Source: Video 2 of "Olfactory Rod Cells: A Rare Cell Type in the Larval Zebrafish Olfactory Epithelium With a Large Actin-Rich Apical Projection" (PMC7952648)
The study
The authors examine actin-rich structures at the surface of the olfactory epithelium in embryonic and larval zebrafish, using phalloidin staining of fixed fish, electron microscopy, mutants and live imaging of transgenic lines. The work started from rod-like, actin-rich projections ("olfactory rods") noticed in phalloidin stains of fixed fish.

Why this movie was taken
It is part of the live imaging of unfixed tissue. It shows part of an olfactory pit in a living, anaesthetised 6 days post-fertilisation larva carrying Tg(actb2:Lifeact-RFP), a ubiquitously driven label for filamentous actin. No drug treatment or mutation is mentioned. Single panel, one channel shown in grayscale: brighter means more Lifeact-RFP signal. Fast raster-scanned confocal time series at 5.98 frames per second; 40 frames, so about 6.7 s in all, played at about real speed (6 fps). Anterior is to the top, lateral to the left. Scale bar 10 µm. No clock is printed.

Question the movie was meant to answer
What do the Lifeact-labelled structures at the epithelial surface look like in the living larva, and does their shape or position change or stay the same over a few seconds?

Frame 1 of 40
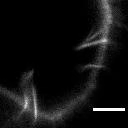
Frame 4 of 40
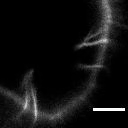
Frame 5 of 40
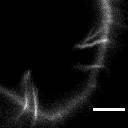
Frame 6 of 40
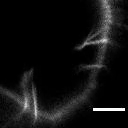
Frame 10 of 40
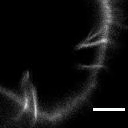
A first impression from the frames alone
Rods keep bending in the living larva while their bases stay still. Seen: the rods change shape between almost all frames 0.17 s apart, while their bright bases and the apical band hold position and length is broadly kept. The motion continues to the end, so it is not the aftermath of one disturbance. Known: actin assembly is far too slow to redraw a 10 µm projection this fast, and cilia in larval nasal pits beat at tens of hertz. Inference: anchored actin bundles are deflected repeatedly, most simply by cilia-stirred water. Fixed, phalloidin-stained tissue could not show this. It raises the question of whether the rod cell senses flow or contact or is moved passively.

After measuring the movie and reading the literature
Actin rods in fish noses rock continually
Actin rods in the living zebrafish nose rock about still bases, as the authors already reported; in a faster movie the one rod that could be measured moves at about 17 times a second, in step with flickering cilia beside it, but whether cilia push it and how much it truly bends are untested.

Olfactory rods are single, tapering actin projections about 10 µm long on a rare cell type in the larval zebrafish nose. The first reader saw them change shape over seconds while their bases stay put, and suggested that cilia-stirred water moves them.

No available movie tests the cause directly: there is none with still cilia. What can be seen is motion. In three of three traced rods (of four named, one larva), sideways scatter rises from the level of resting epithelium at the base (0.03-0.09 µm) to 0.2-0.35 µm near the tip. The tissue does not drift, no frames repeat, and motion lasts to the end. The fourth structure was judged only by eye.

'Bending' is unsettled. The two medial rods look kinked; the posterior rod, lying at right angles, leans as a unit. Line-by-line scanning draws a rapidly rocking stiff rod as a wave, and the authors explain Figure 4B's zigzag that way. A raster model fits the medial rods (77%, 82%), but real lean-plus-bend fits nearly as well (67-68%, 78-81%), fitted amplitudes are not constant, and the scan axis could not be established. Distortion probably contributes; flexure is not excluded.

Movie 3, at 50 frames a second, offers one measurable rod. It moves at 17.03 Hz, with flanks in antiphase as sideways motion demands, strongest near the tip and absent in the cell body. Brightfield cilia beside it flicker in the same frequency bin, and those further along at about 15-16.4 Hz. Allowing for the choice of the best among 46 rod-free blocks, no time-shifted trace matched the observed coherence of 0.68. Against this: a pooled cilia region gave equivocal locking; rod and best-block frequencies agree in two of three movie thirds and part in the last (18.0 against 15.5 Hz), and pooled cilia agree in none; the 17 Hz motion is under 0.1 µm and 38% of tip variance; two blurred rod regions show no peak. This favours local ciliary drive for one rod but does not prove direction or generality.

The finding is not new. The paper's abstract, Results and movie titles report oscillation 'possibly as a result of ciliary beating', and its Discussion raises sensing of ciliary flow. Patchwork beating of nose cilia is also known (PMC9940908). What remains is measurement: a base-to-tip profile in three rods, a caution about reading bends from this scan, and a frequency match in one rod. Filming live rods in cilia-motility mutants would decide the cause.

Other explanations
1. Real flexure of the medial rods versus raster distortion: not separable here. For raster: simulation of a rigid rod scanned along its length gives rigid fit 34%, raster fit 94%, resembling the 37% seen but with a better raster fit than the 77% seen; one perpendicular rod is straight; Fig 4B zigzag. Against: lean-plus-bend fits almost as well; fitted amplitudes vary widely (CV 0.58 and 0.46; Rayleigh noise 0.52), not a constant oscillator; noise statistics did not reveal the scan axis. Fixed rods can be curved (Fig 1A', 3E''), though that is static shape. Raster contributes substantially: about 65%.
2. Active myosin or actin movement: unlikely given the match to local cilia, but never tested; agarose-filled pits stop rods (Fig 4C legend), which would block any mechanism. About 8%.
3. Drift, heartbeat, scanner jitter: base and band are still. Under 2%.
4. Brightfield crosstalk or clipping in the Movie 3 rod signal: 5.6% of tip pixels clip, but flanks are antiphase. About 5%.
5. Rod image or its shadow altering nearby brightfield: blocks without rod colour still match, but an unlabelled moving neighbour or the rod's own refraction is possible. About 10%.

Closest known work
PMC7952648 (opened): nearest; same movie, same finding, same suggested cause. Left as new: only measurements (base-to-tip profile in 3 rods; frequency and coherence in 1 rod).
PMC9940908 (opened in passages): 4 dpf zebrafish nose cilia beat in local frequency patches (example pixels 24.5-25.9 Hz), coherence analysed by the same kind of method; actin rods not found in the passages read. My 15-17 Hz is slower than those examples.
PMC10810531 (opened in passages): motile cilia belong to multiciliated cells at the pit edge, olfactory cilia are immotile, so any driver is probably the former.
Searches for later work on rod motion returned only the source paper. Reiten et al. 2017 was not opened.

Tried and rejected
My first view that Movie 2's bends are mainly a raster effect (about 80%) was weakened by a check and lowered. Phase relation of rods 1 and 2 in Movie 2: 0.28 against a 95% null of 0.27, marginal, not used. Pooled-region coherence and phase locking in Movie 3 mixed phases and was equivocal. Frame-to-frame frequency in Movie 2 was not sought: anything above 3 Hz aliases. Scan axis from noise: undetermined. Scripts that failed part-way: checks (coherence results in 35 had already printed); rest rerun in 6 and 37. Cannot be run here: rods with immotile cilia, myosin inhibition, filming above 50 fps.

